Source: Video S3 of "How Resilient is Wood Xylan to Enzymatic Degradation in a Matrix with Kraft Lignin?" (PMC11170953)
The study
The authors build thin-film models of the plant cell wall, with a cellulose base layer on silicon and birchwood xylan and/or pine kraft lignin spin-coated on top. They treat them with a GH11 endoxylanase (Neocallimastix patriciarum) and follow the films by high-speed atomic force microscopy (HS-AFM) and surface plasmon resonance.

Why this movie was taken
It follows one blend film, xylan to lignin 2:1, in sodium phosphate buffer, pH 6. There are no cells or fluorescent labels. Single panel, HS-AFM height image in tapping mode: colour gives height, from black (0 nm) to white (100 nm). Axes are in nm, field 500 x 500 nm; a black strip at the right of the first frame contains no image. Frames are about 12 s apart; the printed clock runs from 0 to 998 s. Enzyme is added during scanning, and a "+Xylanase" label is printed in later frames. The scanning tip can itself disturb soft material, giving horizontal streaks.

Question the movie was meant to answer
Does the surface of the blend film change after xylanase is added, and if so how, when and where?

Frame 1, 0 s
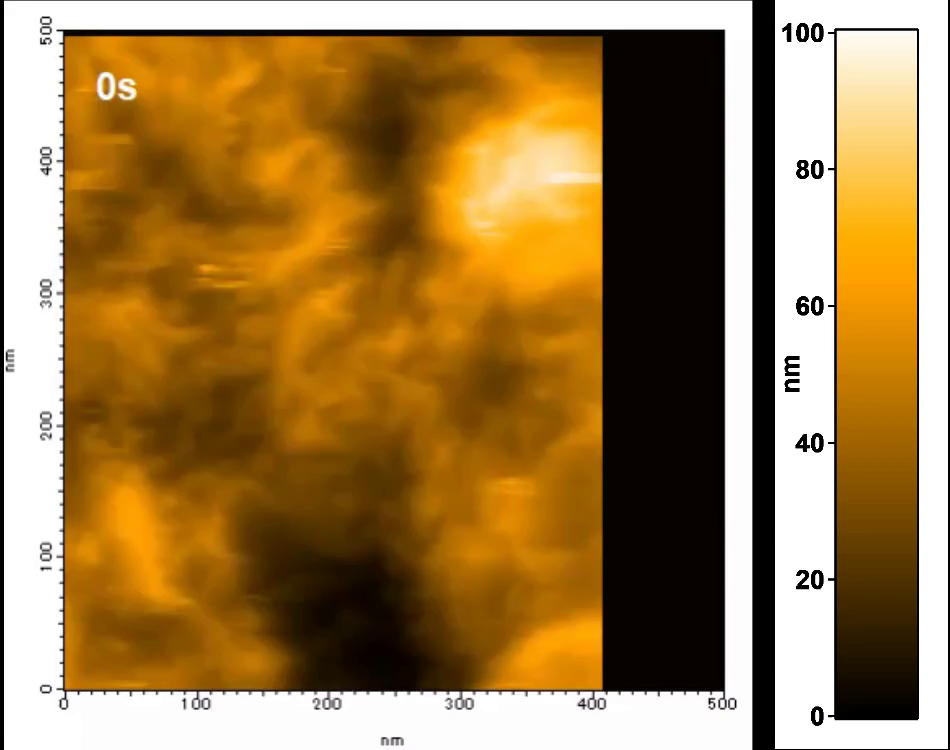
The film is a stripped-down plant cell wall: birchwood xylan and pine kraft lignin, mixed 2:1, lie over a cellulose base and are hydrated in pH 6 buffer. In wood, xylan coats cellulose fibrils and links them to the hydrophobic lignin matrix. The GH11 xylanase cuts β-1,4 bonds within the xylan backbone, releasing short soluble fragments, but cannot cut lignin or cellulose. Lignin may therefore shield xylan or bind the enzyme unproductively. The experiment asks whether xylan in this blend is still reachable, in which case its domains should lose height or loosen while lignin remains.

No enzyme label is printed yet, so this is most likely the untreated state. The polymers form an uneven, continuous matrix of lumpy domains tens of nanometres across, mostly about 30–60 nm high on the scale. One large aggregate rises to roughly 80–95 nm, and a deep depression falls close to zero, probably a thin spot or gap in the blend. Height alone cannot say which domains are xylan or lignin; the tall aggregate could be lignin-rich, but that is a guess. Short streaks on the aggregate and some ridges suggest soft, swollen material that the tip moves, so later changes must exceed this disturbance.

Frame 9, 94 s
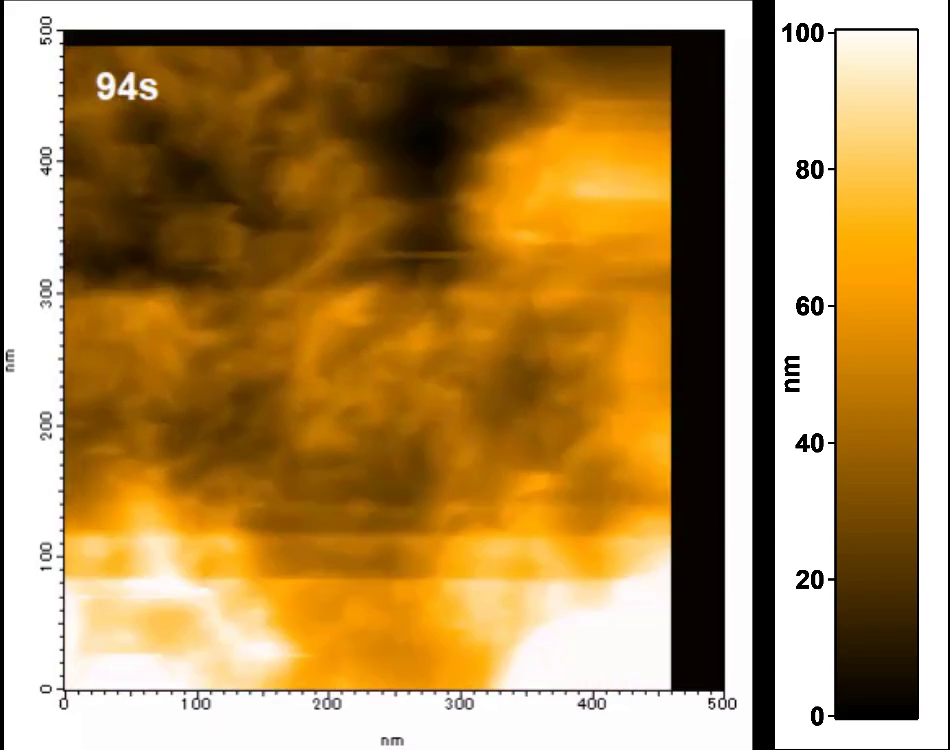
The hydrated blend holds its structure from 0 to 82 s: the same ridges, hollows and tall aggregate persist, so xylan and lignin neither dissolve nor reorganise on this timescale. The aggregate reads taller at 35–47 s but returns to about its earlier height by 59–82 s, more like variable tip tracking over tall, possibly compliant material than lasting swelling. This sets the background variation any enzyme effect must exceed.

At 94 s, height jumps along straight, full-width scan lines. The deep depression now reads about 55–60 nm and its neighbours saturate, yet their outlines remain recognisable and the relief is displaced sideways by roughly 20–30 nm. Polymer gain or xylan hydrolysis would not respect scan lines, so this is a disturbance of the measurement, possibly from adding enzyme solution. No xylanase label is visible, so that link is a guess, and nothing here yet shows xylan being cut.

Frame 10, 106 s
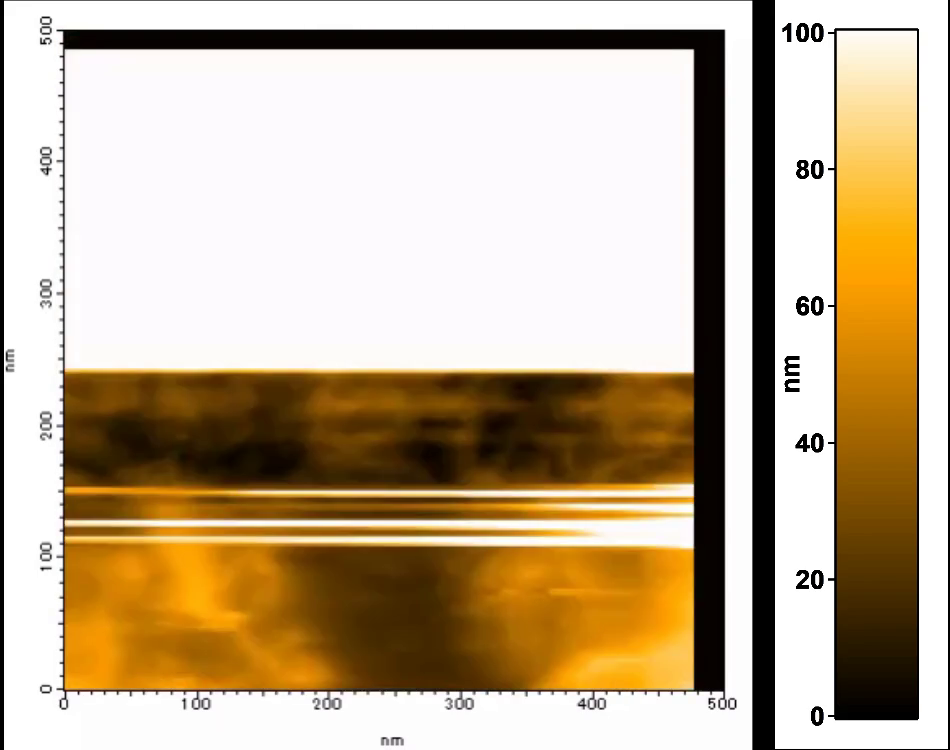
The blend cannot be followed across most of its surface in this interval, but where it can be read, its matrix is still intact. Over roughly half the field the height saturates, with an edge that follows one scan line, and further saturated lines cross the part below. Xylan hydrolysis or polymer swelling would follow domains rather than scan lines, so the probe has probably lost proper tracking, perhaps because liquid was added. Any white enzyme label would be invisible against the saturated area, so the time of addition remains uncertain.

In the lowest band, the hollow between two raised domains drops from about 55–60 to 20 nm, and the formerly saturated aggregate beside it is readable again at about 70–80 nm. Ridge, hollow and aggregate fall together and keep their arrangement, shifted sideways by about 30 nm. That indicates a baseline change and drift, not selective loss of xylan. Enzyme effects must be judged against relief once scanning settles.

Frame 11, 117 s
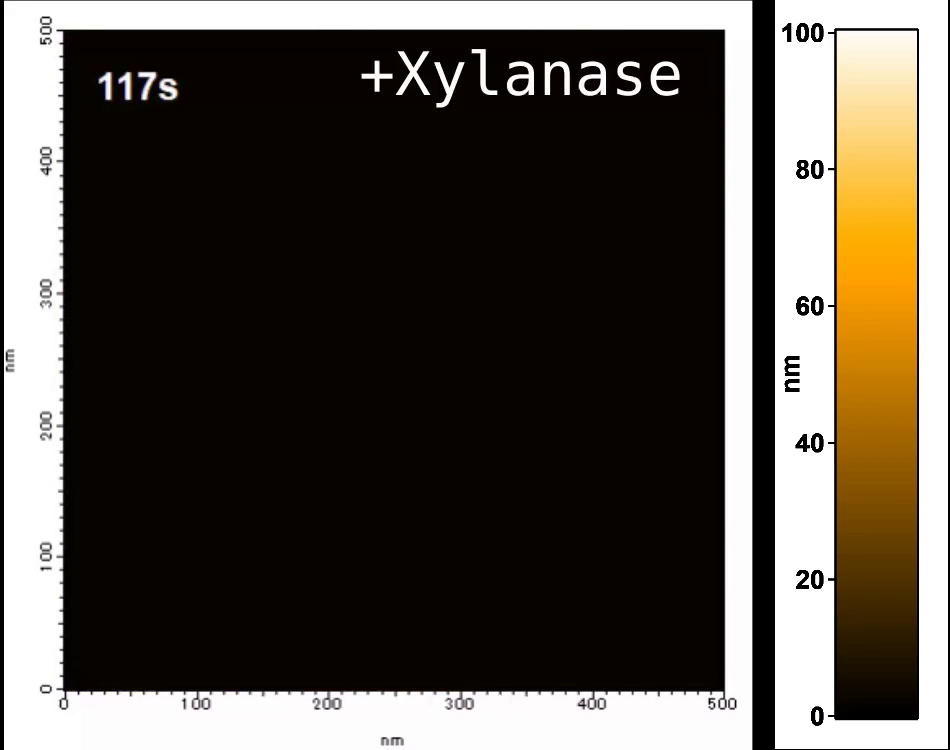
The film is now marked as exposed to xylanase, so from here the enzyme can in principle reach and cut xylan, but this frame cannot show whether it does. The "+Xylanase" label is readable for the first time at 117 s, while the whole field sits at the bottom of the height scale with no relief at all. That cannot be digestion: a GH11 enzyme leaves lignin and cellulose uncut, and domains clearly present at 106 s would not all vanish within about 12 s. The probe has most likely lost the surface or its height range.

The label strengthens the earlier guess that adding enzyme solution caused the disturbance from 94 s, though the exact moment remains hidden. Enzyme is probably still mixing into the buffer and diffusing to the film, where it must find xylan not covered by lignin. Any very early xylan loss would be missed during this blind interval.

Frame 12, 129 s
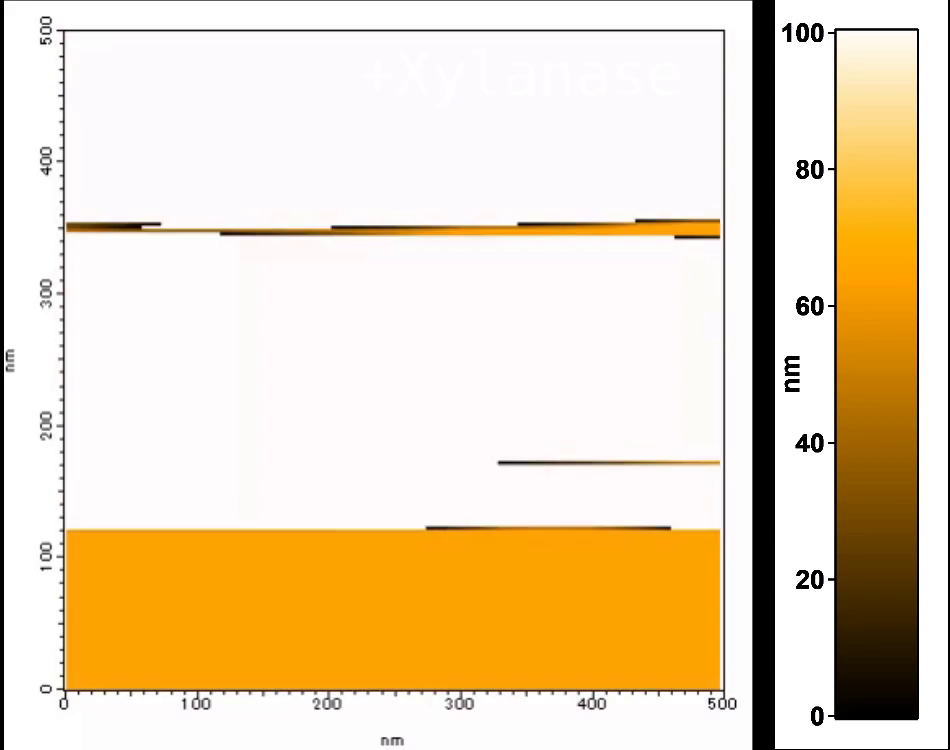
The xylanase can probably already reach the blend, but its action still cannot be seen, because the film's surface is not being measured. At 129 s most of the field has gone from the bottom of the height scale to saturation. The remaining quarter is a perfectly flat plateau at about 65 nm, bounded by a scan line and without a single ridge, hollow or aggregate. Neither xylan swelling nor hydrolysis could erase all relief this way, and uncut lignin and cellulose would keep some texture. The few ramps through intermediate heights run along scan lines, as expected of a height signal swinging while the probe tries to regain the surface.

GH11 xylanases are generally small proteins that diffuse quickly, so exposed xylan may already be losing fragments; that is a guess. The blind interval now spans at least 117–129 s, so any early loss can only be inferred by comparing the returning relief with the pre-enzyme film.

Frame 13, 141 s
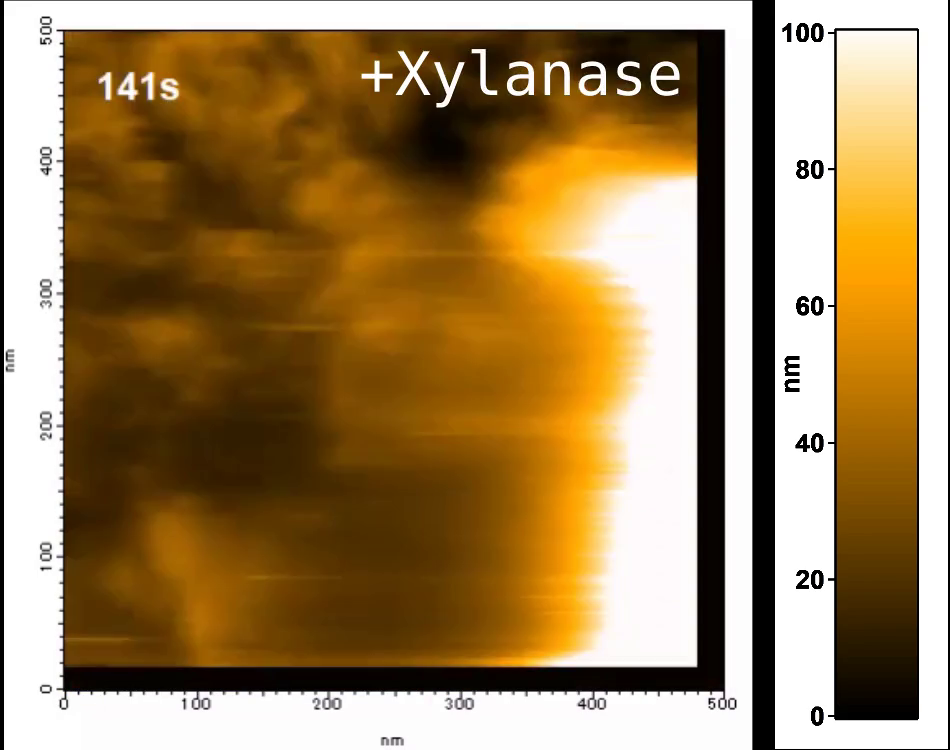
The blend has survived the blind interval as a textured matrix: at 141 s lumpy domains about 20–45 nm high are readable again, so the saturated and flat frames were lost tracking, not loss of the film. Any xylan removed so far has not dissolved the matrix wholesale, although losses of a few nanometres would be hidden by the change in baseline.

A deep hollow lies beside a mass that now exceeds 100 nm and runs down one side of the film. These may be the earlier depression and aggregate, but the match is uncertain because the scanned area has probably shifted. Cutting xylan releases soluble fragments and should not by itself build such height; local swelling of loosened material, displaced aggregate or poor tracking could. The mass's ragged, line-by-line edge and the smeared relief beside it favour poor tracking or soft material moved by the tip. This frame is therefore a provisional post-enzyme reference, not evidence of hydrolysis.

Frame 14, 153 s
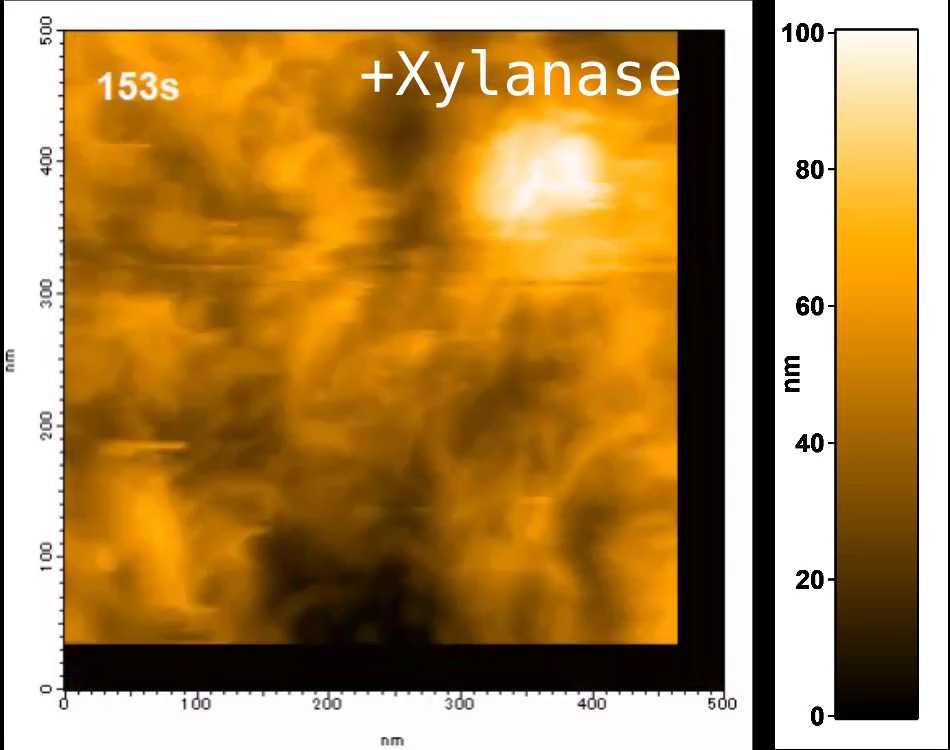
The blend is whole and properly readable again, and its matrix looks much as an undigested film should: a continuous network of lumpy ridges and hollows, with one discrete aggregate roughly 100 nm across and 90–100 nm high. The broad mass that exceeded 100 nm at 141 s has given way to ordinary relief at about 35–60 nm, so most of it was poor tracking, not swollen or displaced polymer.

Most of the remaining matrix reads some 15–25 nm higher than at 141 s, while the elongated ridge and the hollow beside the aggregate persist, shifted sideways by about 20–30 nm. A near-uniform rise means a resetting baseline plus drift; xylan cutting should lower or loosen particular domains. A depression near 0 nm lies where relief was smeared before, so its depth cannot be called xylan loss. Hydrolysis may have begun at exposed chains, but this frame is mainly the better post-enzyme reference.

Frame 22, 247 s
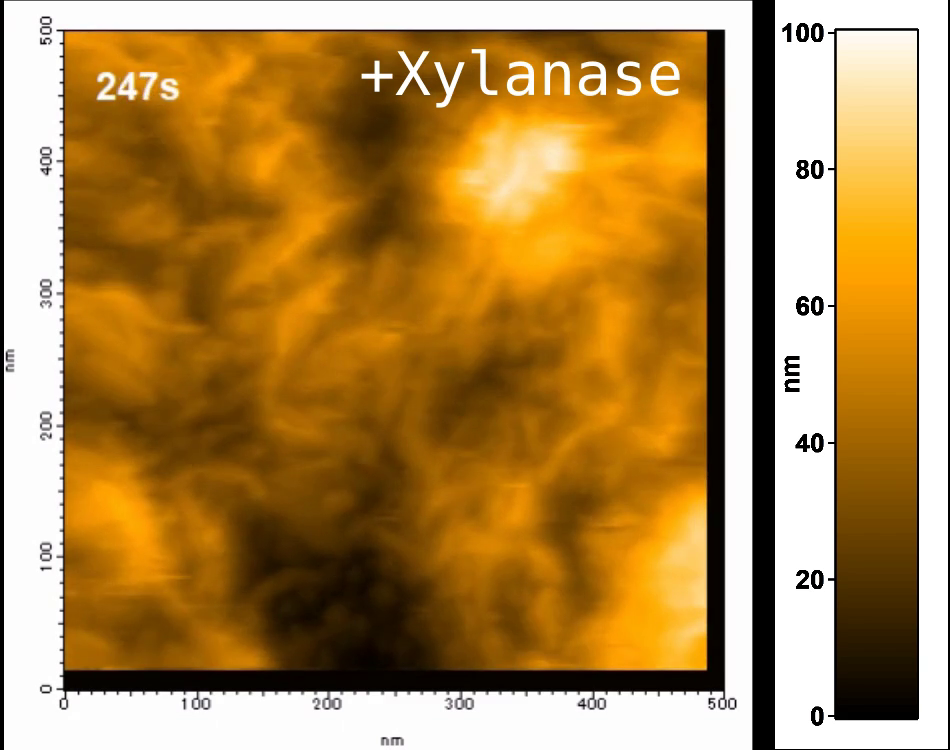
The blend keeps its architecture for about 130 s after the enzyme label appears, so any xylan hydrolysis so far is gradual or confined, not bulk dissolution. The curved ridges, the hollows and the near-zero depression all persist, drifting by only about 15–20 nm. Much of the matrix sinks slowly by roughly 5–10 nm, and the aggregate's tallest part shrinks to about 85–95 nm. Xylan loss could lower the film, but ridges, hollows and aggregate sink together, so a shifting height reference is at least as likely.

A second mass, reaching about 80–90 nm, appears at the border from 188 s. Most of it was probably revealed as the imaged area extended, but its edge seems to rise slightly while the matrix falls. Local swelling of loosened xylan is possible, though not established.

Narrow, fibre-like ridges look crisper by 247 s. Xylanase may be stripping soft surface chains, but steadier tracking, with fewer streaks, could also explain this.

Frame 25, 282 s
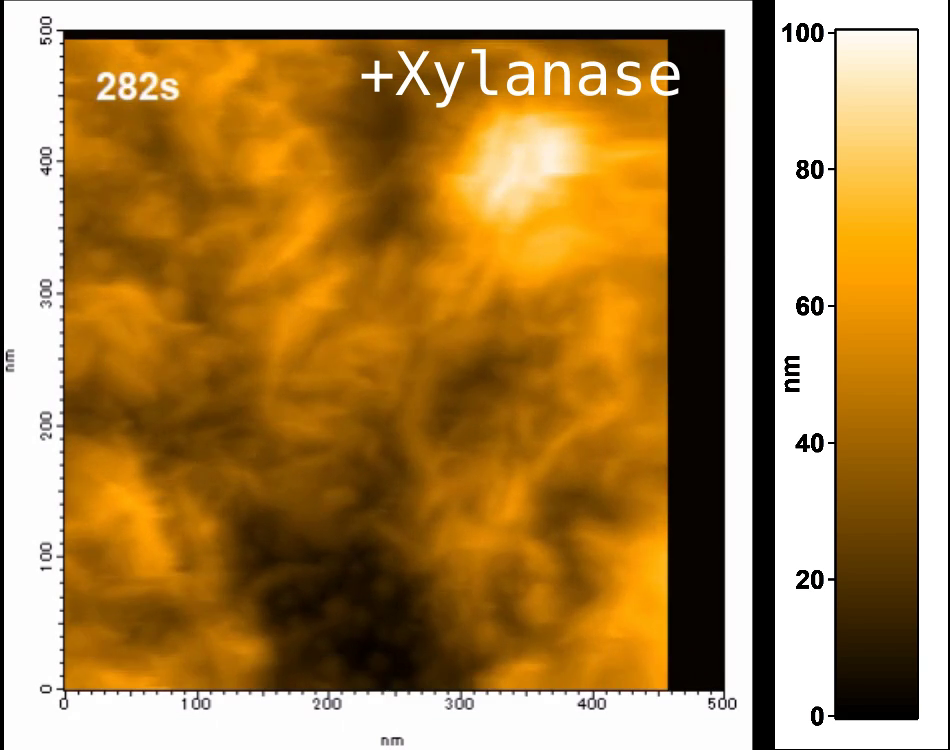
The blend keeps its architecture through about 165 s of labelled enzyme exposure, so any xylan cutting is still too slight or too confined to remodel the surface. The thin curved strand, the ring-like ridge and the hollows beside them keep their shapes. At 270 s relief jumps in height and sideways along one scan line but rejoins by 282 s, which is a scanner disturbance and not collapsing polymer.

The aggregate again reads about 90–98 nm, so its earlier slight shrinkage was probably a shifting height reference, not lost xylan. The border mass drops to roughly 65–70 nm mainly because its tallest part has left the imaged area, so its suspected swelling cannot be tested. Ridges grow no crisper, which weakens the idea of progressive surface stripping.

Rounded grains about 15–25 nm wide persist in the deep depression. They are far larger than a single GH11 enzyme and could be lignin nanodomains, though height cannot identify them.

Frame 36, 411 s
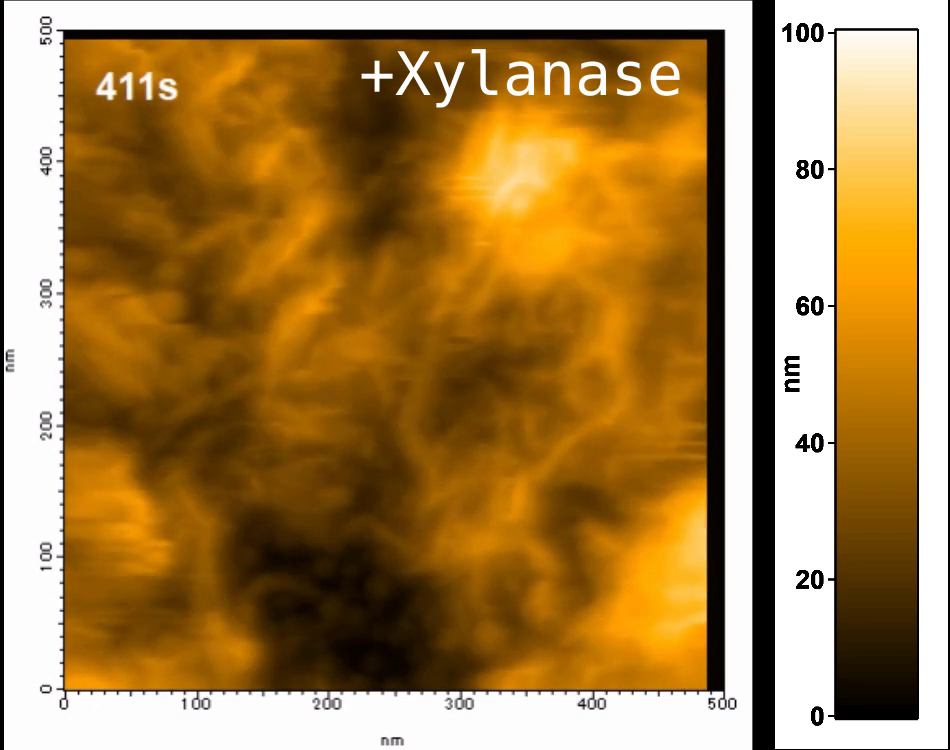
The blend keeps most of its architecture after nearly 300 s of labelled enzyme exposure, but one domain starts to come apart at the end of this interval. The raised domain beside the grainy depression holds its form to 376 s; from 387 s its lower end frays into strips, and by 411 s it stops at a blunt, scan-aligned edge. Xylanase may be loosening xylan there so that the tip drags and shears it, though the tip alone could do this to soft material.

The curved strand, the ring-like ridge and the grains in the deep depression persist, arguing against bulk dissolution. The border mass grows to about 80–90 nm mainly because more of it enters the imaged area, supporting the idea that its earlier drop was cropping.

The main aggregate's top eases from about 95 nm at 282 s to about 90 nm by 317 s, stays near there on most scans to 387 s, and reads about 85 nm at 411 s, while the matrix between the two masses drops to roughly 40–45 nm. The contrast between ridges and hollows shrinks by only about 5%, so most of this broad drop could be a shifting height reference.

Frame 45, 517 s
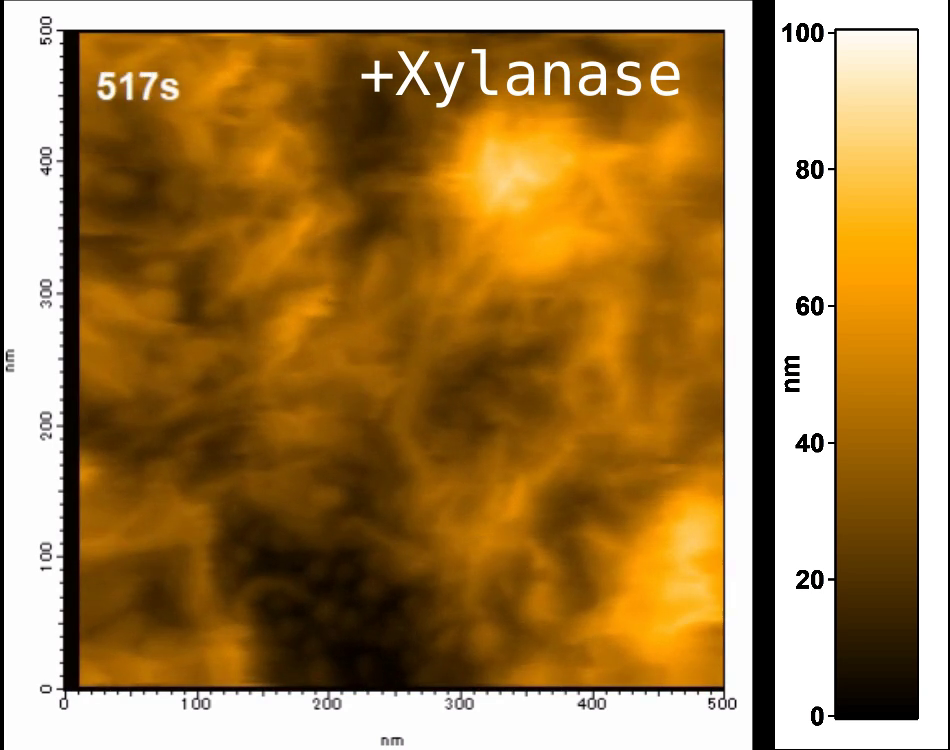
The raised domain beside the grainy depression, already frayed at 411 s, is lost by 517 s, the first clearly local removal since xylanase was added. Its top breaks into streaks by 423–446 s and shrinks to remnants at 470–493 s, and its height falls from about 50 to 37 nm, leaving a lower hollow and exposing a ridge. The neighbouring ridge and the depression's grains stay put and the imaged border moves only about 10 nm, so neither a height-reference shift nor cropping explains it.

Xylanase may have cut xylan holding this patch together, letting loosened material dissolve or be carried off. The streaks and straight, scan-aligned edges equally suggest a soft or weakly attached patch swept away by the tip; both could act together.

Elsewhere the matrix keeps its layout, but its ridges stand slightly less above its hollows: this contrast is about 11% below that at 282 s, against 5% at 411 s. A pure offset cannot do that, so the blend may be thinning slowly at its high points, although changing tip sharpness is not excluded. The aggregate's top stays at about 82–87 nm. The curved strand looks fainter only at 517 s, too briefly to count as thinning.

